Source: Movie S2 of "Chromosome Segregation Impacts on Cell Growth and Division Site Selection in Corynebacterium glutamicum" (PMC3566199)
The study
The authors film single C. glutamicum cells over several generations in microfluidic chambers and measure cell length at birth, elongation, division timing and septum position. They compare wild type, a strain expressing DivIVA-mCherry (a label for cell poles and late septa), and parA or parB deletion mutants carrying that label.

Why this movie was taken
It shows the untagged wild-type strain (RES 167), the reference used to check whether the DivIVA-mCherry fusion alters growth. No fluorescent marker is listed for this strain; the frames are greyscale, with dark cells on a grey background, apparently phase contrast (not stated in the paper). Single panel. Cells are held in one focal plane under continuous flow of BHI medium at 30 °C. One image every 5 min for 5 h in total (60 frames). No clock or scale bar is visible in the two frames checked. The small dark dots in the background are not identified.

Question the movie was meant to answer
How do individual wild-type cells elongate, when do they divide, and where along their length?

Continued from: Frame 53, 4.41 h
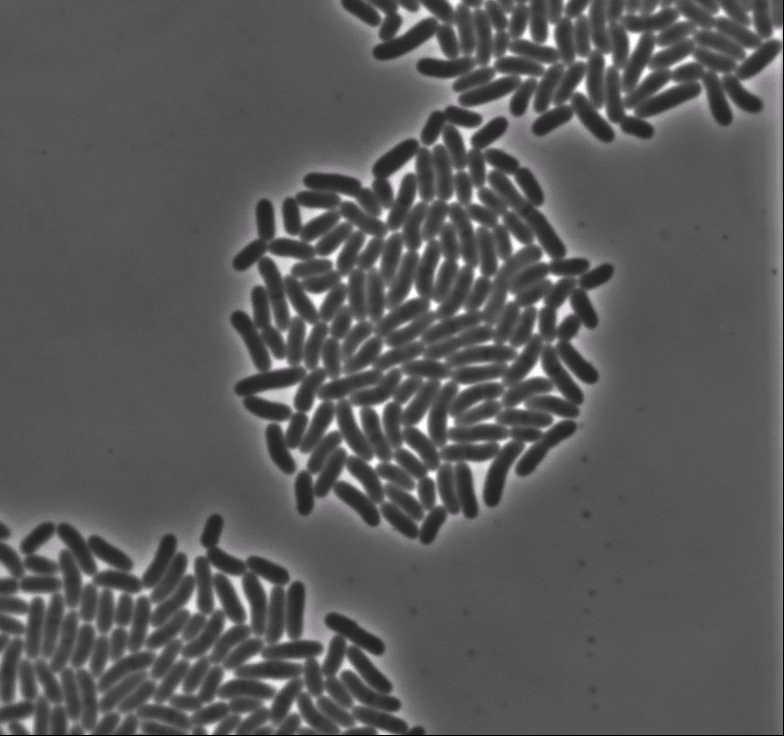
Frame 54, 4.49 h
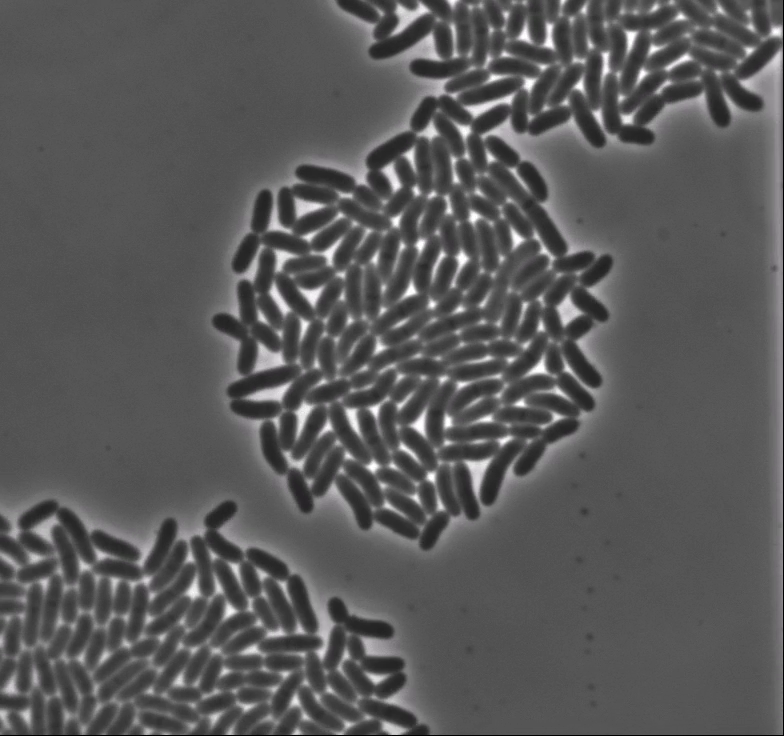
Separation stays fast: at least nine cells split again in five minutes, close to the seven or eight expected of a colony of roughly 130 that doubles about every hour. Undivided margin rods lengthened only slightly, so elongation has not visibly sped up, and nothing here requires that related cells divide together.

The kinked lower-right rod has parted at its narrowing into similar daughters, confirming that separation had begun there. A left-flank rod snapped sharply, swinging one daughter into open medium, while a nearby upper-left rod's daughters stayed almost in line among neighbours. Several central rods also split and remained nearly aligned, consistent with packing limiting the swing. These interior divisions give no sign of nutrient limitation.

Septum placement still varies: two central rods each left a clearly short daughter, while others split nearly evenly. The colony's top has now closed most of the gap to the neighbouring colony.

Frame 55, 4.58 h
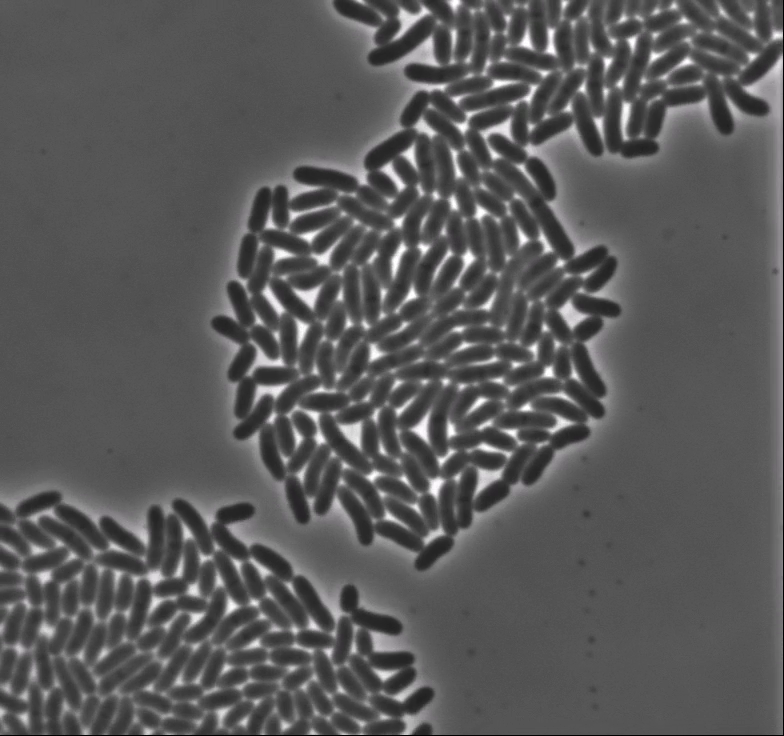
The colony keeps dividing at its usual pace, with about nine separations visible in five minutes. It now holds roughly 140 cells, for which a one-hour doubling predicts about eight.

Freedom to move again shapes the outcome. The long left-flank rod snapped to about a right angle, its outer daughter swinging across the gap. The large lower-right margin rod gave two similar daughters at an open angle. Just inside it, two stacked horizontal rods each split near the middle into shallow Vs, while near the lower left an upright rod bent sharply at its new junction. At least two more central rods divided, so interior cells still show no sign of starvation.

The lowest margin cell lengthened and moved outward without dividing, probably pushed by growth behind it. The long upper-right margin rod also elongated slightly and remains unsplit.

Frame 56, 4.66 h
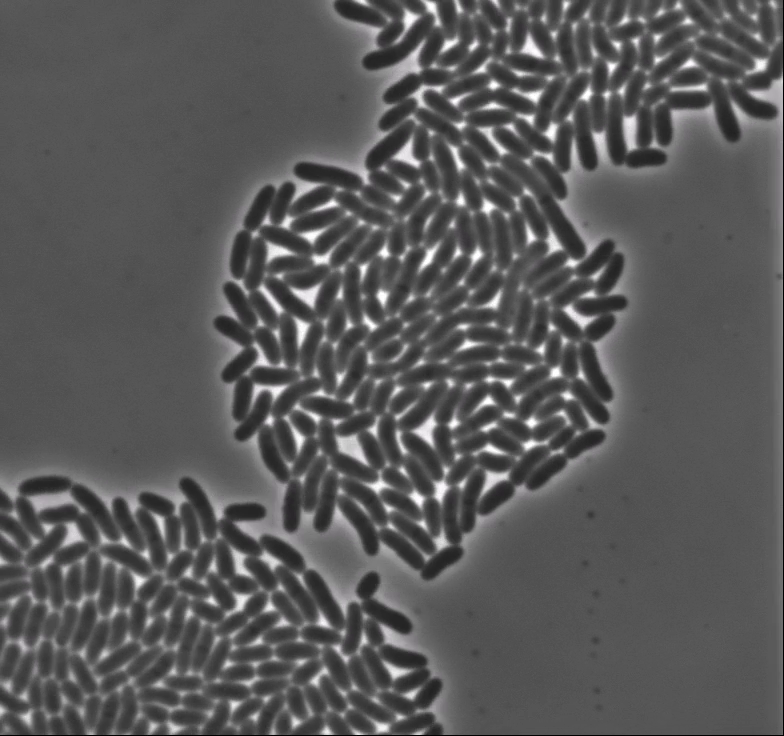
The colony is still splitting asynchronously, with at least three clear separations in five minutes and several more likely in the crowd, so the lower count does not show slowing. A long lower-left interior rod snapped to an open angle, leaving two broadly similar daughters beside a gap among their neighbours. Wide swings therefore do not need open medium; local free space is probably what matters. A bowed rod lower in the colony appears to have left daughters much closer to one line where packing is tighter.

The neighbouring colonies behave alike. An upright margin rod in the lower one split, its outer daughter swinging almost flat along the edge, while a rod in the upper one sent a daughter into the junction with the central colony, which is now closed by touching cells.

At the narrowing lower gap, a small margin cell tilted and shifted outward without dividing, probably pushed by growth behind it. The long upper-right and upper-left margin rods remain unsplit.

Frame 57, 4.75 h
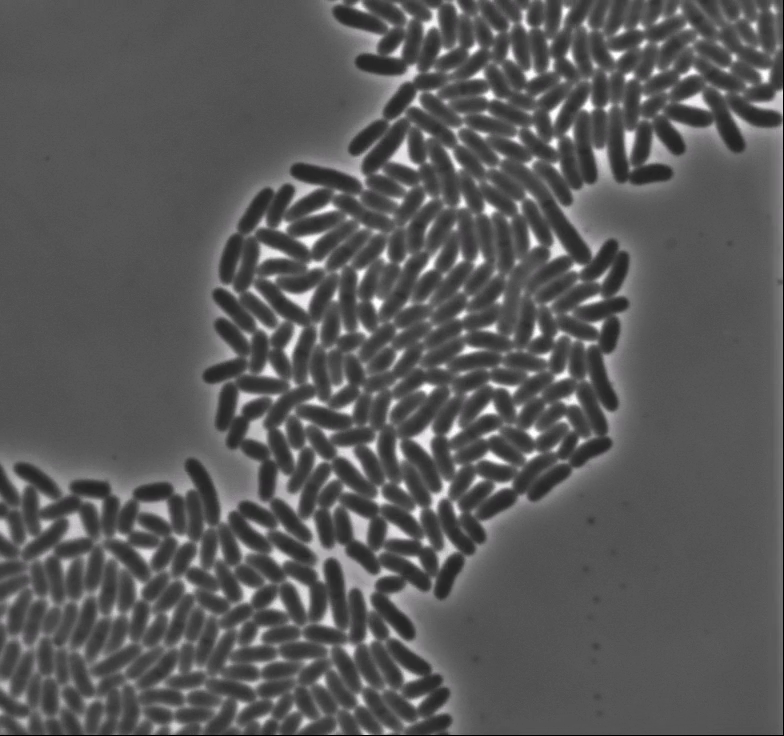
The colony is still dividing without a visible slowdown. At least four separations are clear in five minutes, and more are likely where crowding hides cell identities. On the left flank, the slightly curved outer rod snapped into an angled pair, and the curved margin rod beside it also split, its daughters opening outward. Just inside this edge, an upright rod gave two short daughters meeting at an open angle within a gap, as expected if local free space permits the swing. In the upper colony, a long curved margin rod also split, leaving one daughter nearly flat at the edge.

Growing cells have now brought the central and lower colonies into contact at the left of their gap. Several cells there turned and slid, and a small cell between them, already tilted at 4.66 h, swung on until nearly flat without dividing, probably pushed by neighbours. The lowest margin rod also rotated undivided, again showing that turning alone is not division. Both long upper margin rods remain unsplit.

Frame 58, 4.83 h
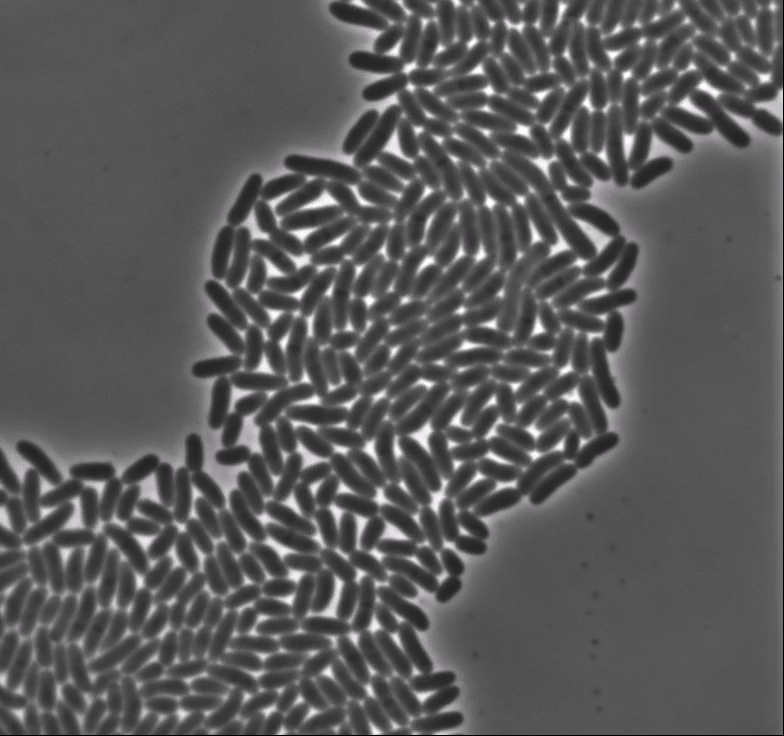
The colony is still dividing, and its growth has now largely closed the gap to the lower colony. Cells from both sides meet across most of the former channel, leaving only small interstices. The lowest margin rod, which had earlier only rotated, has split into two short, angled daughters. Just above it, a longer edge rod has also divided, its outer daughter swung almost flat.

The lower colony's protruding curved rod has snapped at a septum not far from midlength, giving an upright outer daughter and a tilted inner one. Nearby, a long upright rod facing the gap appears to have split, its outer daughter wedged obliquely among cells from both colonies. In the upper colony, another margin rod has separated at the dark mark it carried at 4.75 h.

At the junction there, a long cell now projects beside the long upper-right rod. It is within about 5% of the length of the rod that lay there at 4.75 h, and two short cells now sit behind it, so it was probably pushed out by a division next to it rather than newly born. The long upper-left rod has lengthened slightly without splitting, but it was born only about 0.4 h ago, so this is expected.

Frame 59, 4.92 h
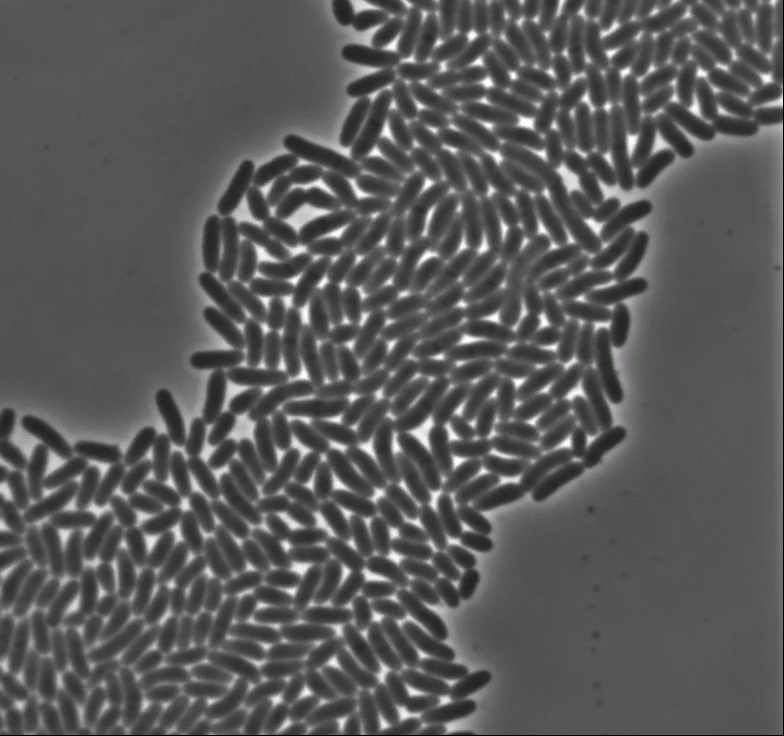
The colony is still dividing at 4.92 h, with no visible slowdown. In the upper left of the central colony, two neighbouring interior rods appear to have split at about the same time. Their daughters form nested arches around a newly opened gap, so snapping in crowded regions may push neighbours apart as well as depend on space already there. At the upper-right junction, the projecting cell did not divide: it kept its length and swung outward until it pointed away from the colony. The two short cells behind it also turned, probably all pushed by growth on both sides of the junction.

The other colonies keep pace. Two upper-colony margin rods snapped into angled pairs, while a long rod inside the lower colony split with its daughters nearly in line. Beside the closing left gap, a long rod now projects into open medium. It is too long for the short cell there to have grown into, so neighbours probably squeezed out an existing rod, though I cannot trace which.

The long upper-left rod tilted and lengthened but remains unsplit about 0.5 h after its birth, younger than any cell followed to division.

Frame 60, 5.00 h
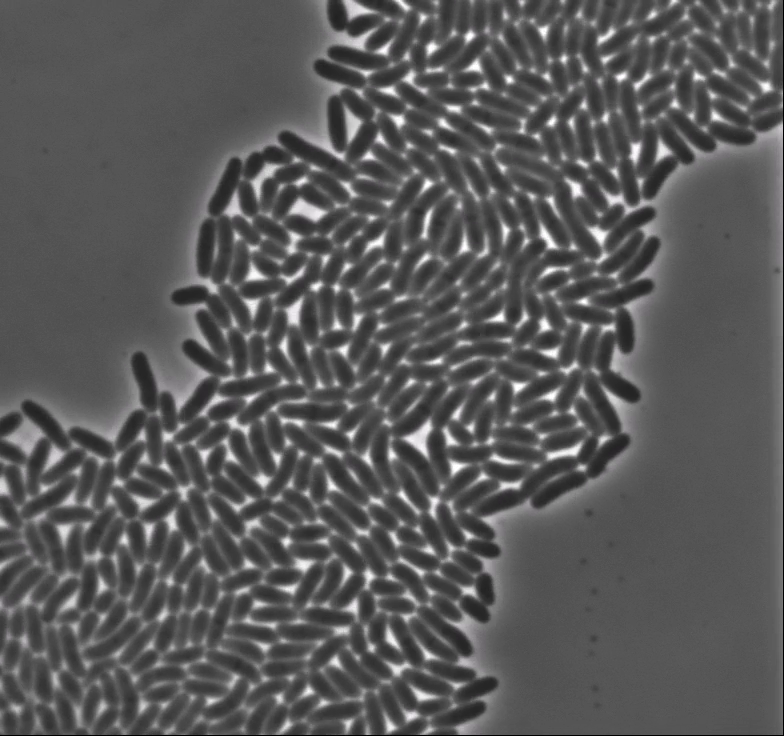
The wild-type cells are still elongating and dividing at 5.00 h, the end of the movie, with no visible sign of nutrient limitation. On the left flank, a long rod snapped nearly perpendicular, its outer daughter swinging into open medium. The long right-flank margin rod gave similar daughters, the lower one swung outward. The rod beside the long upper-left margin rod split into two short cells, and at least two interior rods became short angled pairs.

Other cells only moved. The horizontal left-flank rod tilted undivided, and the projecting rod slid farther out, while a nearby interior gap closed, probably because elongating neighbours forced rearrangement.

The long upper-left rod remains unsplit; in the 0.6 h since its birth it lengthened nearly 1.4-fold, so it is long mainly because it was born long. A long left-interior rod is also unsplit but has a faint midlength mark, probably a septum awaiting wall splitting. Overall, untagged cells double in a little under an hour, with separation timing that depends on birth length and septa often near, but not reliably at, midcell.

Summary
Wild-type *C. glutamicum* rods elongate, build a cross-wall, then split abruptly, often swinging into a V. From other work, new wall is inserted at DivIVA-marked poles, but nothing in this movie locates growth along the cell. Four founders became six cells by 0.76 h, twelve by 1.44 h, 31 by 2.80 h, about 45 by 3.22 h and roughly 140 by 4.58 h. These counts imply a doubling time of about 54 min, close to the mean cycle of 0.96 h in the first sixteen cells followed from birth to separation. Cells soon fell out of step, and cells born long generally divided before those born short. Dark transverse marks often preceded separation at the same place (from 2.12 h onward), so septation probably comes before wall splitting. Sharp snaps were common where daughters had room to swing, while packed pairs often stayed nearly in line. The colony met the upper one by about 4.6 h and the lower one from 4.75 h. Cells were still dividing at 5.00 h, with no visible sign of starvation.

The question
The movie answers it partly. Elongation is clear: undivided cells lengthened about 1.3- to 1.8-fold over the intervals ending at 2.80 and 3.22 h. Without wall landmarks, polar insertion and each pole's share cannot be judged. Division timing is fairly clear for separation: sixteen cycles lasted 0.7 to 1.4 h, and the shortest newborns took longest (correlation of birth length with cycle time about -0.7). In one unequal pair the long sister took about 0.7 h and the short one about 1.3 h. Septum closure is mostly unseen. Septum position is often near midcell, but clearly unequal daughters, up to about 1.6 to 2 times different, appear at 1.44, 3.64, 4.32 and 4.41 h. Crowding hides lineages after about 3 h, so the spread of septum positions still needs measuring in more cells. Comparison with DivIVA-mCherry requires the other movies.

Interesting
First, septation may precede visible separation by 10 min or more. An interior rod marked at 3.81 and 3.90 h parted there by 3.98 h, and off-centre marks at 4.32 h foretold unequal daughters at 4.41 h. Confidence is moderate, because some marks could be polyphosphate granules. A membrane dye or fluorescent D-amino acid, with imaging every minute, would time closure against splitting.

Second, short newborns delayed division rather than skipping it (1.36–3.05 h). In eleven cells measured to the image before separation, the length added showed no clear link to birth length, as expected if cells add a roughly constant length per cycle. A larger study of this species found nearly that behaviour [PMC8594916]. A long margin rod fits too: it was born long, took an ordinary 0.93 h and left long daughters. Confidence is high for the delay and moderate for the mechanism, since few cells were measured. Measuring all early lineages would test it.

Third, local space seems to shape the swing, and snapping may itself open gaps. Packed daughters often stayed in line, yet paired interior splits at 4.92 h surrounded a new gap. In *Mycobacterium smegmatis*, confinement likewise makes straight separation more likely [PMC4999543]. Confidence is moderate for the first and low for the second. Varying chamber confinement, and weakening the hinge with mutants in wall-splitting hydrolases, would test both.

